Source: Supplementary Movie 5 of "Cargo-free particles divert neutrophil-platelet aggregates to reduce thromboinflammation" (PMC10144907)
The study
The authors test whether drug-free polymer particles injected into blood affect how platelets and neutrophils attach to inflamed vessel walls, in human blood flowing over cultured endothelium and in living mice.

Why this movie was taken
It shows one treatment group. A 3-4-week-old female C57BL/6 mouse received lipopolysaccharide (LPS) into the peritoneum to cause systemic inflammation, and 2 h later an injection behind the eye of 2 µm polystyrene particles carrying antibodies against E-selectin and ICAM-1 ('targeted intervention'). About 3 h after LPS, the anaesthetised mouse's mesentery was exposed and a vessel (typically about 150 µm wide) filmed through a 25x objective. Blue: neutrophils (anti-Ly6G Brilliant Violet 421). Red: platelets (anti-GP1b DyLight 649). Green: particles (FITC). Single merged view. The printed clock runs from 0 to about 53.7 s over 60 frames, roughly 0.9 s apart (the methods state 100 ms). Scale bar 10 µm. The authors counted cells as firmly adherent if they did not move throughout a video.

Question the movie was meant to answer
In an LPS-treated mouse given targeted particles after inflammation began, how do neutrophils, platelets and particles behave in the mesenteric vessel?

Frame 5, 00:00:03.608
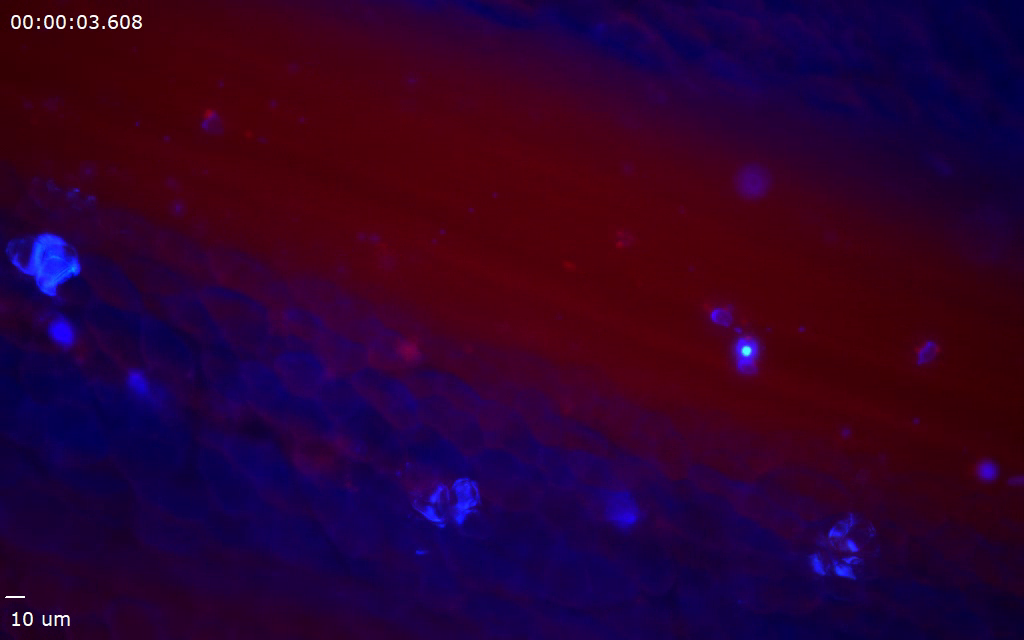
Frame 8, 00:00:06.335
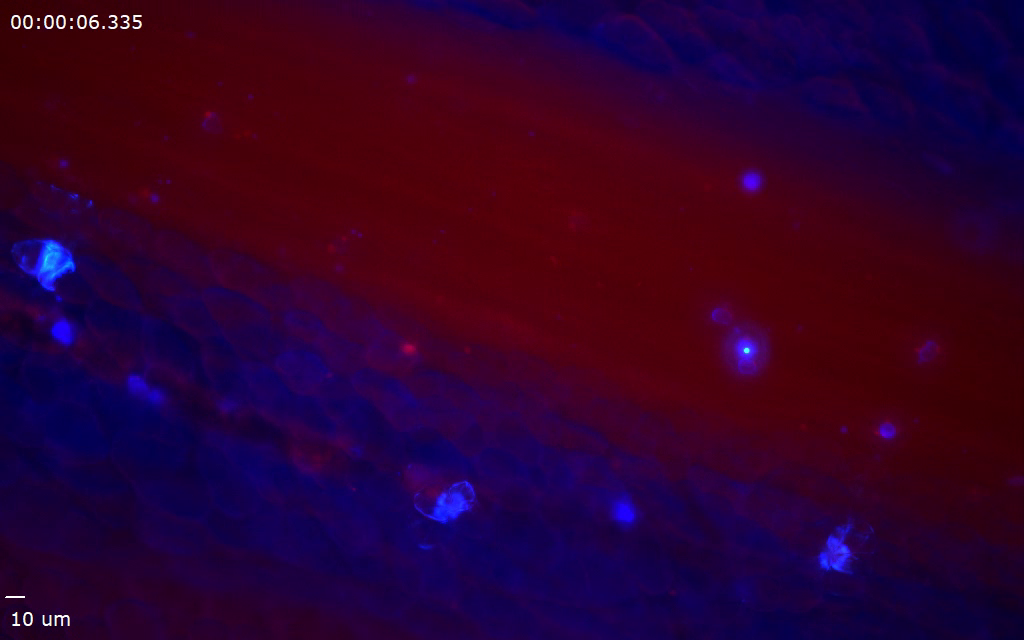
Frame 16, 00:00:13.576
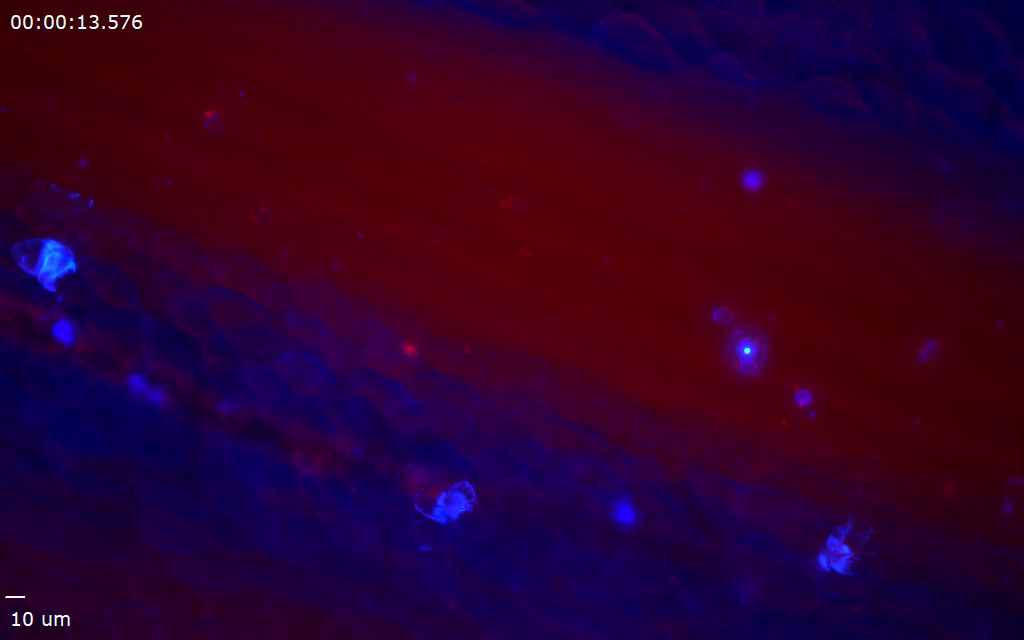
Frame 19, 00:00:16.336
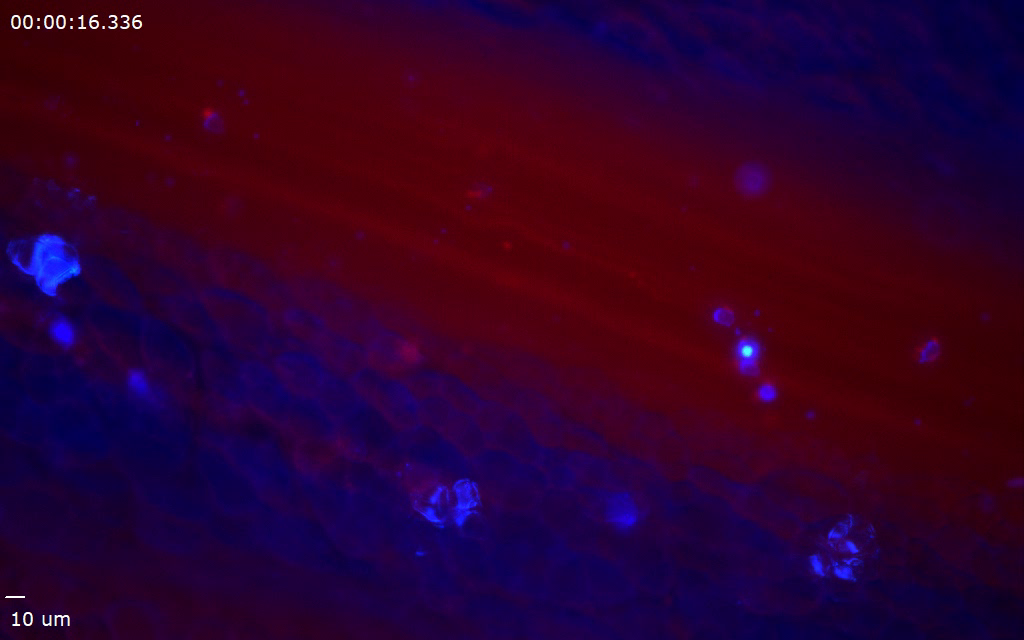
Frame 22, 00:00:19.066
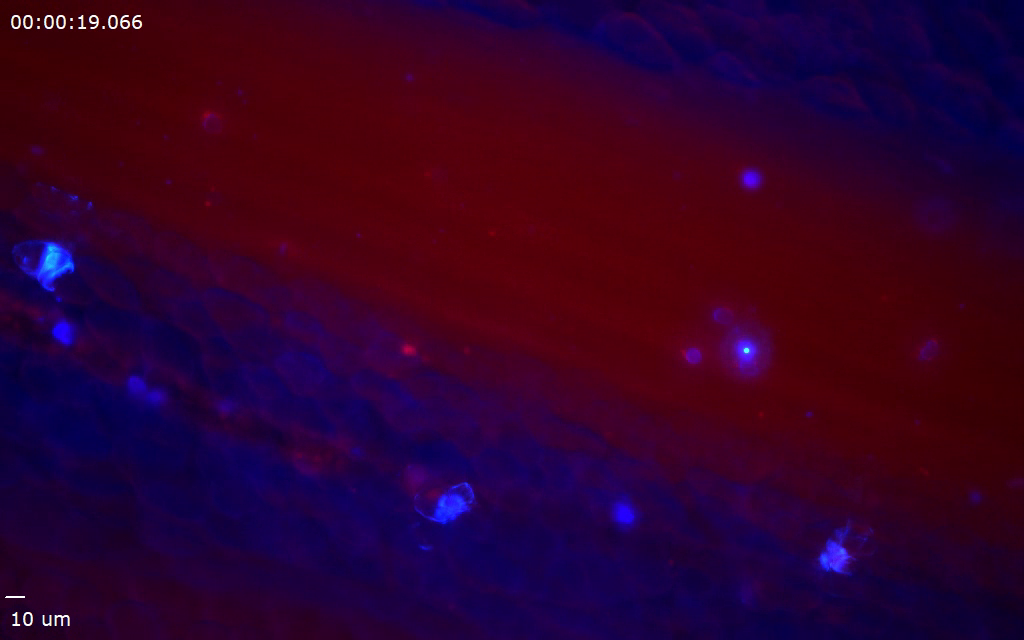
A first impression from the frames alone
A held neutrophil grows a platelet tail only in its own wake. The frames show GP1b signal beginning as a small cap on this fixed cell. From about 42 s it becomes an elongated patch drawn out downstream, while the upstream face gains little. The notes measured roughly fivefold growth in area in similar focus. It is known that the lee of a protruding adherent cell has low shear, and that activated platelets bind neutrophil PSGL-1 through P-selectin. I infer that this cell acts as a seed: platelets collect where its body shelters them, or its rear surface is enriched in PSGL-1. Other held neutrophils at similar focus do not gain a comparable tail, so adhesion alone is not enough. The observation matters because targeted particles did not prevent this local growth in this vessel.

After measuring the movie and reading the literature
Stuck neutrophil gathers platelets on downstream side
In an inflamed mouse vessel, one neutrophil held on the wall gathered several times more platelet signal within a minute, mostly on its downstream side; such growth was seen in only 2 of 15 held neutrophils compared over time, while downstream-sided platelet caps were also common without particle treatment.

A neutrophil held on the wall of this inflamed mesenteric vessel gathers platelets during the film, but it is the only one of three held cells here that clearly does. Its Ly6G outline stays within about 4 px for 54 s. GP1b signal touching it covers 54-94 px in frames 2-7, about 200-250 px in frames 35-37 and 396-514 px in frames 58-60. Intensity rises from about 2-3k to 16-21k. The neutrophil's own Ly6G peak is comparable across these windows and the background rises about 8%, so focus or display scaling cannot explain it. In sharp frames 89% of signal in opposed sectors is downstream.

The first account needs correcting. A cap is present from the start. The largest step is visible by about 32 s, after a defocused gap. The drawn-out tail at 42-45 s appears when a separate platelet-like spot becomes joined to the patch, reaches about 18 µm from the cell centre, then shortens to 11-15 µm. Upstream and lateral faces gain platelets too after frame 50.

The side bias is not special to this cell or treatment. Downstream share exceeds one half in 18 of 21 held neutrophils in four movies, including 5 of 5 in the LPS-only movie without particles. The stricter test, mean direction within 60 degrees of flow, passes 14 of 21: 8 of 9 heavily loaded cells but 6 of 12 light ones. The heavy/light cut was made afterwards.

Growth is much rarer: 2 of 15 cells with early and late values. The second, in Movie 3, was in softer focus and carried more signal upstream in frames 26-38 before becoming downstream-sided. This counts against simple capture in a sheltered wake. Platelets swept or carried to the cell's rear would fit it, and both mechanisms remain untested: there are no flow, receptor or depth data.

The nearest paper I opened reports that moving tumour cells are captured on the downstream side of adherent neutrophils in flow chambers. Another suggests platelets bind the PSGL-1-rich neutrophil uropod. The older in vivo papers most likely to have reported this could not be opened.

The source paper already reports that most wall platelets sit on held neutrophils and that polystyrene particles, targeted ones included, do not alter platelets per neutrophil. I viewed Figs 4 and 6 and searched the supplement text; Figs 5, 7 and the supplementary images were not viewed. What remains is modest: side and time course for a few cells, one vessel per treatment, in compressed two-dimensional video. The no-LPS and neutrophil-depleted movies were not checked.

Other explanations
FOCUS CHANGE ONLY (about 5%). For: frame 20 briefly doubles in area, and frames 25-30 are lost to defocus. Against: gain persists over some 25 frames at matched Ly6G peak.
CHANNEL MISREGISTRATION OR COLOUR SHIFT (about 3%). For: flow runs up-left in three of the four movies. Against: platelets ring the neighbour at (929,344) on several sides; in the vertical vessel two of three heavy caps point mainly up; offsets change with time within one cell.
PLATELETS DELIVERED BY A PASSING ROLLING CELL (about 5% for the lasting gain). For: direct contact in frames 38-42. Against: the gain is present at frames 35-37 before contact and no extra remains at 44-47. Earlier delivery during the defocused frames 25-30 cannot be excluded.
PLATELETS ADHERING TO THE WALL BESIDE THE CELL (about 15% as a contributor). For: a fixed red spot near (206,92) appears by frames 32-36 without an obvious cell. Against: the main patch abuts the Ly6G rim throughout. No depth data.
LIGHT- OR DYE-INDUCED ACTIVATION during filming (about 10% as a contributor). For: growth coincides with illumination, and fixed red spots end somewhat above the start (11, 15, 22, 19, 16 in five windows). Against: they do not rise steadily and most held cells gain little. No unilluminated control.

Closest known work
NEAREST OPENED: PMC3281875. States that in flow chambers moving tumour cells tend to be captured by an adherent neutrophil on its downstream side, not upstream or lateral, and ties this to contact time and reduced drag. Same geometry; differs in cell captured, and is in vitro and computational. Left as new: the same side bias for platelets on held neutrophils in a living vessel, with one focus-matched time course.
PMC10144907 (source; opened): same platelet-on-held-neutrophil aggregates, counted per cell; no direction or time course in the passages seen.
PMC5116072 (opened): activated platelets bind intravascular neutrophils through P-selectin/PSGL-1; its discussion suggests platelets use the PSGL-1-rich uropod that protrudes into the lumen. Same partners; lung; no flow-side measurement in the passages seen.
PMC2772164 (Hidalgo 2009; not openable), and the paper titled 'Neutrophils scan for activated platelets to initiate inflammation' (tried as PMC4280847, not openable): from memory, held polarised neutrophils in mouse venules capture circulating platelets on defined surface domains. Leads only; likely the nearest precedents, and could remove the remaining novelty.
PMC6255980 (review; opened): cites Hidalgo 2009 only in the passages seen.

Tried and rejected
Focus-only explanation, tested with the cell's own Ly6G peak. Lasting delivery by the rolling cell in frames 38-42, tested before and after contact. Field-wide platelet deposition, by counting fixed red spots: no steady rise. Self-reinforcing growth of heavy caps, proposed in my first draft: dropped, because loaded cells in Movies 1 and 4 stay nearly constant. Automated triplet tracking of flow is noisy, ambiguous for red in Movie 4; direction rests on visible rolling cells plus the dominant blue angle bin. Particle brightness in a check used a wrong crop and its red/blue cell window missed the cell; a check values are not used.

